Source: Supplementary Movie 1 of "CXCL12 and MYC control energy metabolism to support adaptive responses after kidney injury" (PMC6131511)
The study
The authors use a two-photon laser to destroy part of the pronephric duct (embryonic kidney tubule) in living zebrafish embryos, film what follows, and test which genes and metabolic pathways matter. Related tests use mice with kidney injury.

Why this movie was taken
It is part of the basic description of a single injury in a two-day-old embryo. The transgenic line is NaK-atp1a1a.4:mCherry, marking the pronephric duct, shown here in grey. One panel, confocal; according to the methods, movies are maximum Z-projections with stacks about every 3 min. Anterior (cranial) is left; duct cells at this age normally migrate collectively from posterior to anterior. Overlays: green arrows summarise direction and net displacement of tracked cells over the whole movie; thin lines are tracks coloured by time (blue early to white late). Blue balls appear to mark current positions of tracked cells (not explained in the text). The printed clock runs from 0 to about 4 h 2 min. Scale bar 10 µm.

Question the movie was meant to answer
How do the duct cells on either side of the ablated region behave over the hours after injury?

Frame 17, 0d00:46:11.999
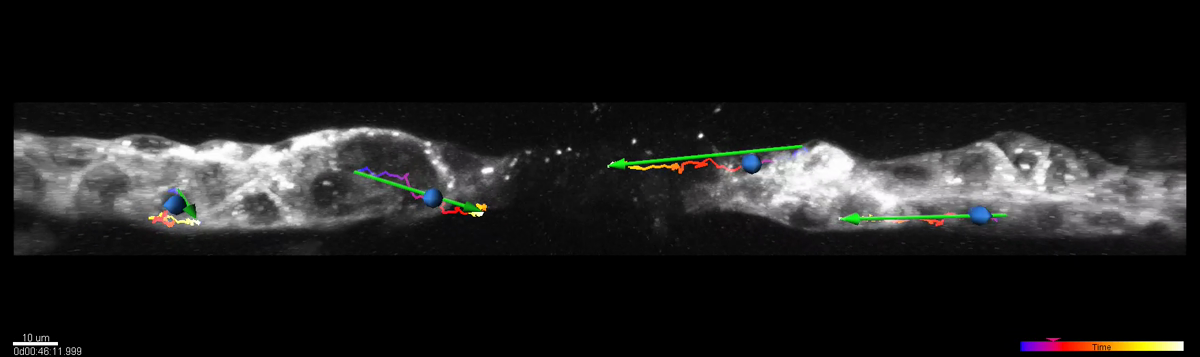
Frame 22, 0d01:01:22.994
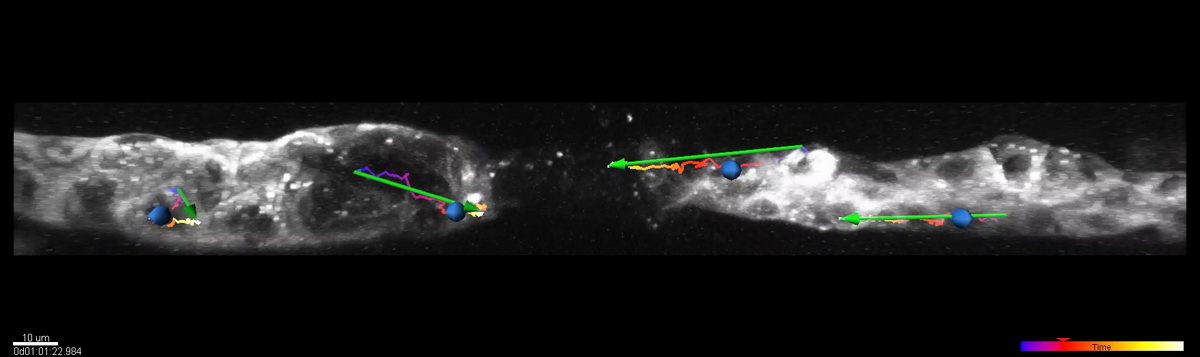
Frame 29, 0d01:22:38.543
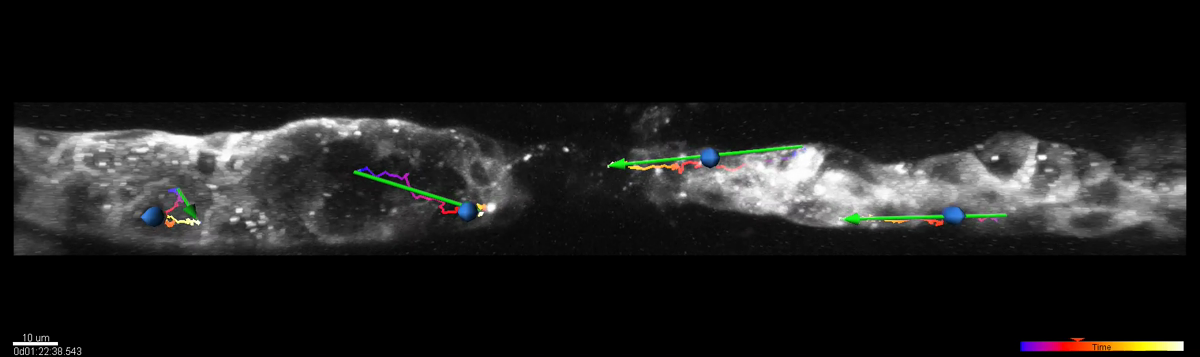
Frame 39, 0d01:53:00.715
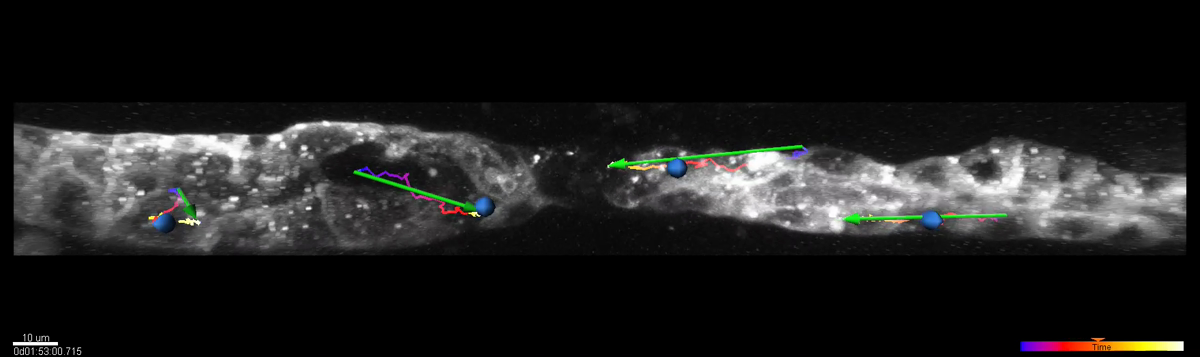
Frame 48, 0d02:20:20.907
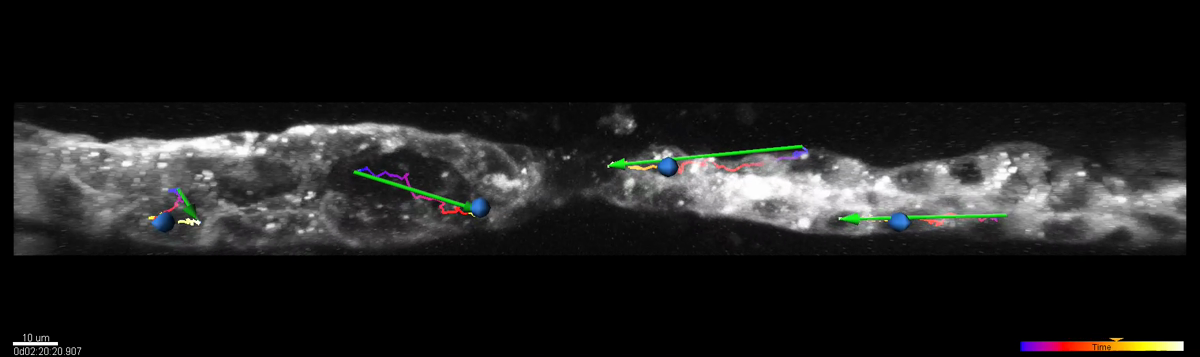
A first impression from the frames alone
One ballooning dark space becomes a row of partitioned chambers upstream of the break. Seen: a dark compartment with a punctate rim balloons between about 37 and 55 min and widens the stump. It later spreads headward. After about 2 h 26 min an oval chamber forms at the tip, and by 3 h 05 min to 4 h 02 min thin labelled walls divide the anterior stump into several rounded chambers, with more dark spaces farther headward by the end. Established: filtrate enters from this side, and debris plugs are reported to dilate the tubule upstream of such injuries. Inference: one open, distended lumen should look like a single space, so the partitions suggest a divided or multi-lumen stump, folded walls, very thin cells outlined by their own edges, or intracellular vacuoles. How such a structure becomes one tubule again is not explained by the background.

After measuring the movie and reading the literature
Blocked kidney tubule swells into bead-like compartments
After a fish embryo's kidney tube is cut, the head-side stump swells and takes on a beaded, partly walled look, seen in two of two embryos filmed clearly enough; the swelling is already reported, and flat projections cannot show whether the walls really divide the space.

What cannot be decided comes first: these are projections without a tracer or apical marker, so whether the compartments connect, and what inflates them, is untested.

The embryonic kidney duct carries filtrate from the head end to the cloaca, so a cut should leave the head-side stump receiving fluid it cannot pass on. The movie fits that. In the one embryo measured, the stump near the wound stayed 15-16 µm wide until about 37 min, reached 24.8 µm by 55 min and peaked at 27.9 µm at 86 min, while the tail-side stump narrowed slightly. The outline itself moves, so bleaching or display scaling does not explain it.

The second part of the observation is only partly right. Several dark compartments with bright lines between them are present late, but they do not simply arise by subdivision of the balloon. The tip chamber opens in bright tissue beyond it, growing from about 10 to 20 µm long between 159 and 200 min, and the arc around the lower chamber is visible by about 95-113 min. In 10 of 10 valid late frames, lines about 1.9 to 2.7 times brighter than the tip or headward chamber separate it from the main one; between main and lower chambers no clear barrier exists in 5 of 10. Small early dark ovals are probably nuclei.

Compartments appear in 2 of 2 embryos whose anterior stump is fully in view. Movie 6, with another reporter, has two in line from 24 min and none seen in the posterior stump. By eye they read as one elongated space at about 152-168 min, but my clipped measurement does not support joining, and the barrier at 24-64 min is as bright as ordinary wall. Movie 2 is suggestive; Movies 8 and 9 cannot test it.

The likeliest reading (about 50%, inferred) is one distended lumen whose wall thins unevenly, so thick segments, folds and cell edges look like partitions in a maximum projection. Separate lumens (25%) remain possible: walls persist, and a membrane-labelled figure shows several walled compartments. Vacuoles are possible for the tip chamber.

The source paper reports upstream dilation and attributes it to filtration; its Figs 1c and 5a print compartmented stumps without comment. The nearest paper opened describes usually transient obstructive dilatation after laser injury. The swelling is known; the compartments are an undescribed detail of a known response. The original stacks, with filtered fluorescent dextran, would settle whether repair includes fusing lumens.

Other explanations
1) Truly separate or temporarily sealed lumens, possibly fusing later: about 25%. For: persistent complete walls in projection (10 of 10 for tip and headward), bright barrier in Movie 6 at 24-64 min, separate origin of the tip chamber, membrane-marked walls in Fig. 1c. Against: a projection turns a ring or a cell above or below into a complete wall; the lower chamber is often not walled off; fusion is seen by eye only in Movie 6 and not supported by measurement. 2) Giant intracellular vacuoles or swollen dying cells, especially the tip chamber: about 15%. For: it grows inside bright tissue from about 10 to 20 µm in 40 min beside very bright puncta. Against: in-line axial chambers of Movie 6. 3) Nuclei or out-of-focus dim cytoplasm: about 5% for the large chambers, likely for the small early ovals. 4) Display scaling, bleaching or drift: about 3%; mean anterior intensity falls slowly (144 to 117), but the outline widens by about 11 µm while the posterior stump in the same frames does not.

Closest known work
Nearest opened: PMC4092191 (matched passages): laser ablation in older larvae; debris plug, obstructive dilatation upstream, 'commonly observed', usually transient, diameter returns to normal presumably after clearing. Same: upstream dilation during migratory repair. Differs: age; no partitions in the passages read (its movies not seen). Left as new: only the compartmented look of the stump and the separate tip chamber, both already visible in this paper's published images. PMC6131511 (source, opened). PMC9322613 (opened at matches): lumen patency re-established after the gap is bridged; no compartments in the passage read. PMC9455417 (opened): no match for lumen, dilation, vacuole or cyst. PMC12238380 (abstract only): several lumens fuse to one in epithelial organoids, a general precedent for rival 1. PMC3399848 (abstract only): flow-induced migration and stretch in the pronephros.

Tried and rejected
First crop cut off the lower half of the duct; replaced in a check. Fixed-row kymograph and first width measure were unreliable because of holes left by threshold and closing; replaced by outline extents in a check. Frame 78 wall values failed (999) and were dropped. Movie 6 barrier measurement: the crop began at row 60 and clipped the upper duct edge at later times. Usable values at 24-64 min were mostly 84-115, which is against easy communication. Clipped later values were about 54-66 at 88-136 min and mostly 89-105 at 152-184 min; they neither establish nor support joining, which I therefore report by eye only. Re-measuring with a full crop was not possible within the call limit. Movie 2 as a no-flow control was rejected: its isolated patch has no balloon like this, but its posterior end fattens with small dark spots, which is ambiguous.

